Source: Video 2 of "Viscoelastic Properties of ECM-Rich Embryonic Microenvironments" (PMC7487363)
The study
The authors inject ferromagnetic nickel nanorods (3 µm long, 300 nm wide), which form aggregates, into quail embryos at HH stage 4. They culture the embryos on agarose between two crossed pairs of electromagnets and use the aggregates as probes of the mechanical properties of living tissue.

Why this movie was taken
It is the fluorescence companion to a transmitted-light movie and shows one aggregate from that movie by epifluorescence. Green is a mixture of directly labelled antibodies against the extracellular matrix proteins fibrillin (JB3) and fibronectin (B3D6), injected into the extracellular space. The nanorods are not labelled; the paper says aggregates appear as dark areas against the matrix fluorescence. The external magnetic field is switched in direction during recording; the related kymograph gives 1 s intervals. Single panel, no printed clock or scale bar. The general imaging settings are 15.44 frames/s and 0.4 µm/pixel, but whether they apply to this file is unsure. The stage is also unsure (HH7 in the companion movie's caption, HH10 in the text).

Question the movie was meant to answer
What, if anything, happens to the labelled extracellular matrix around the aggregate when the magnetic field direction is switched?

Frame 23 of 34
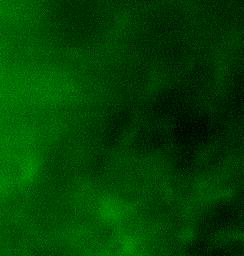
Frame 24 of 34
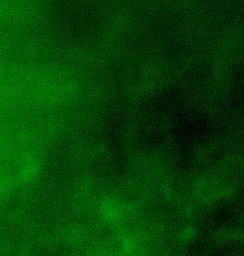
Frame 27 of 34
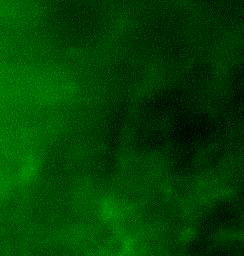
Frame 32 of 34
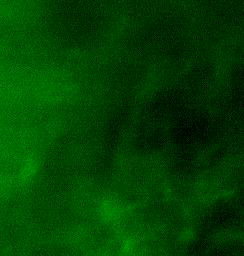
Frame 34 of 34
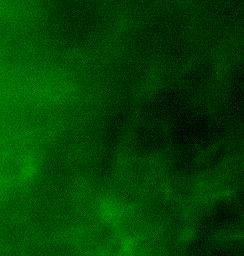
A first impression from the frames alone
Two-phase recovery that stops short of the starting orientation. Seen: between frames 26 and 27 the aggregate leaves its outward orientation quickly. It then creeps in shrinking steps and does not reach the 30 degree lean of the earlier returns. It ends near 9 degrees where it began near 15, still biased toward the side it was last held on. Inference: the field was removed and the tissue pulled the probe back, first elastically and then slowly. The missing part is slow elasticity, viscous flow or plastic change. The field itself is not shown.

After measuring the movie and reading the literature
Tissue springs back fast, then slowly creeps
When the magnet twisting a clump of nickel rods in a quail embryo is apparently switched off, the clump and the tissue next to it jump part of the way back, then creep ever more slowly, and the movie ends after about two seconds with roughly a fifth to a quarter of the turn still left; the paper already plots and models this kind of two-phase recovery.

A clump of magnetic rods between the germ layers of a quail embryo is twisted back and forth. What happens when the twisting stops?

Three things cannot be tested here: whether the field is truly off in frames 27-34 (no coil log), whether recovery finishes later, and whether the leftover flips after an opposite release. One test that could be run, predicting the tail from the frames before release, failed in 2 of 3 traces.

The observation holds. In the main movie's single release, the image falls from about 1 on a rest-to-outward scale to 0.46 in one frame, then to 0.23; rest frames score about 0.02. Rotation of the clump and adjacent matrix falls from -8.7 to -1.8 degrees. In the companion movie, 2 of 2 aggregates do the same, ending 27% and 19% short. The fast step covers 59%, 39% and 56% in the three traces. All come from one embryo.

The surroundings follow only partly. In the companion movie 4 of 4 tissue rings keep 17-22%. In the main movie the nearest matrix ring keeps a noisy residual, but the 50-80 pixel ring returns at once to zero within noise.

The reader's angles are approximate, and the 30 degree leans are probably field-driven positions on the other side of rest, so failing to reach them is not a deficit. The fair comparison is with frames 1-3.

The likeliest reading is viscoelastic recovery cut short after about 2 s (frame time inferred). A single recoverable slow mode of 10-12 frames reproduces the shortfalls when fitted to whole traces, but trained before release it predicts only the large aggregate. The paper's 1.3 s mode predicts too little leftover in all three traces, and free fits to the companion-movie tails flatten early. A permanent part, rods shifting inside the clump or a weak remaining field therefore remain possible. Torque that falls as the rod turns might also explain the misfit; I did not test it.

The paper already reports the main effect. It describes fast and slow phases in loading and relaxation, gives 1.3 s in four embryos, and plots field-off recovery in Figure 4B. Read by eye, the leftover there has the sign of the last hold in 3 of 4 releases, is near zero in the fourth, and is never above about 1 degree at the end. The authors say the stress-free state did not change; their fit shifts its asymptote to zero, so Figure 4D,E cannot show a leftover. Residual deformation after magnetic loading is known in zebrafish mesoderm, and after shear in collagen gels. What remains new is only the size of the shortfall in these two recordings.

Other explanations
1. Viscous flow or plastic change in tissue, about 15%. For: tails flatten; the whole-trace fit with flow is marginally better for all three traces (rms 0.56 against 0.60, 0.13 against 0.14, 0.22 against 0.24). Against: held out, the flow model also misses (-2.5 against -5.6; -0.7 against -1.8) and predicts only the large aggregate (-1.4 against -1.4); Fig. 4B comes back near zero after longer loads; eight correlated points.
2. Rods rearranging or tilting within the aggregate, about 10% as main cause. For: the small rod kinks and changes outline, retains most (27%), and is the trace worst predicted; the main movie's 50-80 px matrix ring has no detectable residual. Against: both aggregates, and 4 of 4 Movie 1 tissue rings, keep a residual.
3. A weak remaining or remanent field, about 7%. For: no coil log; iron cores. Against: the paper plots similar tails in unshaded (off) intervals of Fig. 4B. Not excluded.
4. Drift, focus, bleaching or developmental drift, under 3%. Against: drift under 1 px, rest rotations near zero, and an abrupt slowing change locked to release. The paper does report a rising displacement baseline (Fig. 4A).

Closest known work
Nearest: PMC7487363 (source, opened): same probe, tissue and two-phase field-off recovery. Left as new: only the size of the shortfall about 2 s after release in these two recordings. PMC9812792 (passages opened): zebrafish presomitic mesoderm, ferrofluid droplets through OFF-ON-OFF cycles; relaxation times about 1.6 s and 25 s, and residual droplet elongation after large loads attributed to cell rearrangement beyond a yield strain. Same fast, slow and unrecovered parts; differs in tissue, probe and a systematic load series. PMC5635002 (passages opened): sheared collagen gels recover by two exponentials plus a residual strain; in vitro, minutes. PMC3011006 (passages opened): Xenopus aspiration, power-law viscoelastic fit; no recovery measurement in the passages I read.

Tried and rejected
Nonlinear fits with free switching times were poor (rms 2.9-3.8 deg, small rod) and were dropped. Linear fits with near-fixed switching times looked good on whole traces but failed the held-out test in 2 of 3 traces, so I no longer claim that they explain the leftover. Upper-arm fits in the main movie were unusable where contrast vanishes. Rings at 80-115 px were too noisy. Earlier wording 'more than halfway at once' was narrowed because the small rod recovers only 39% in the first interval. Searches mostly returned unrelated materials papers.

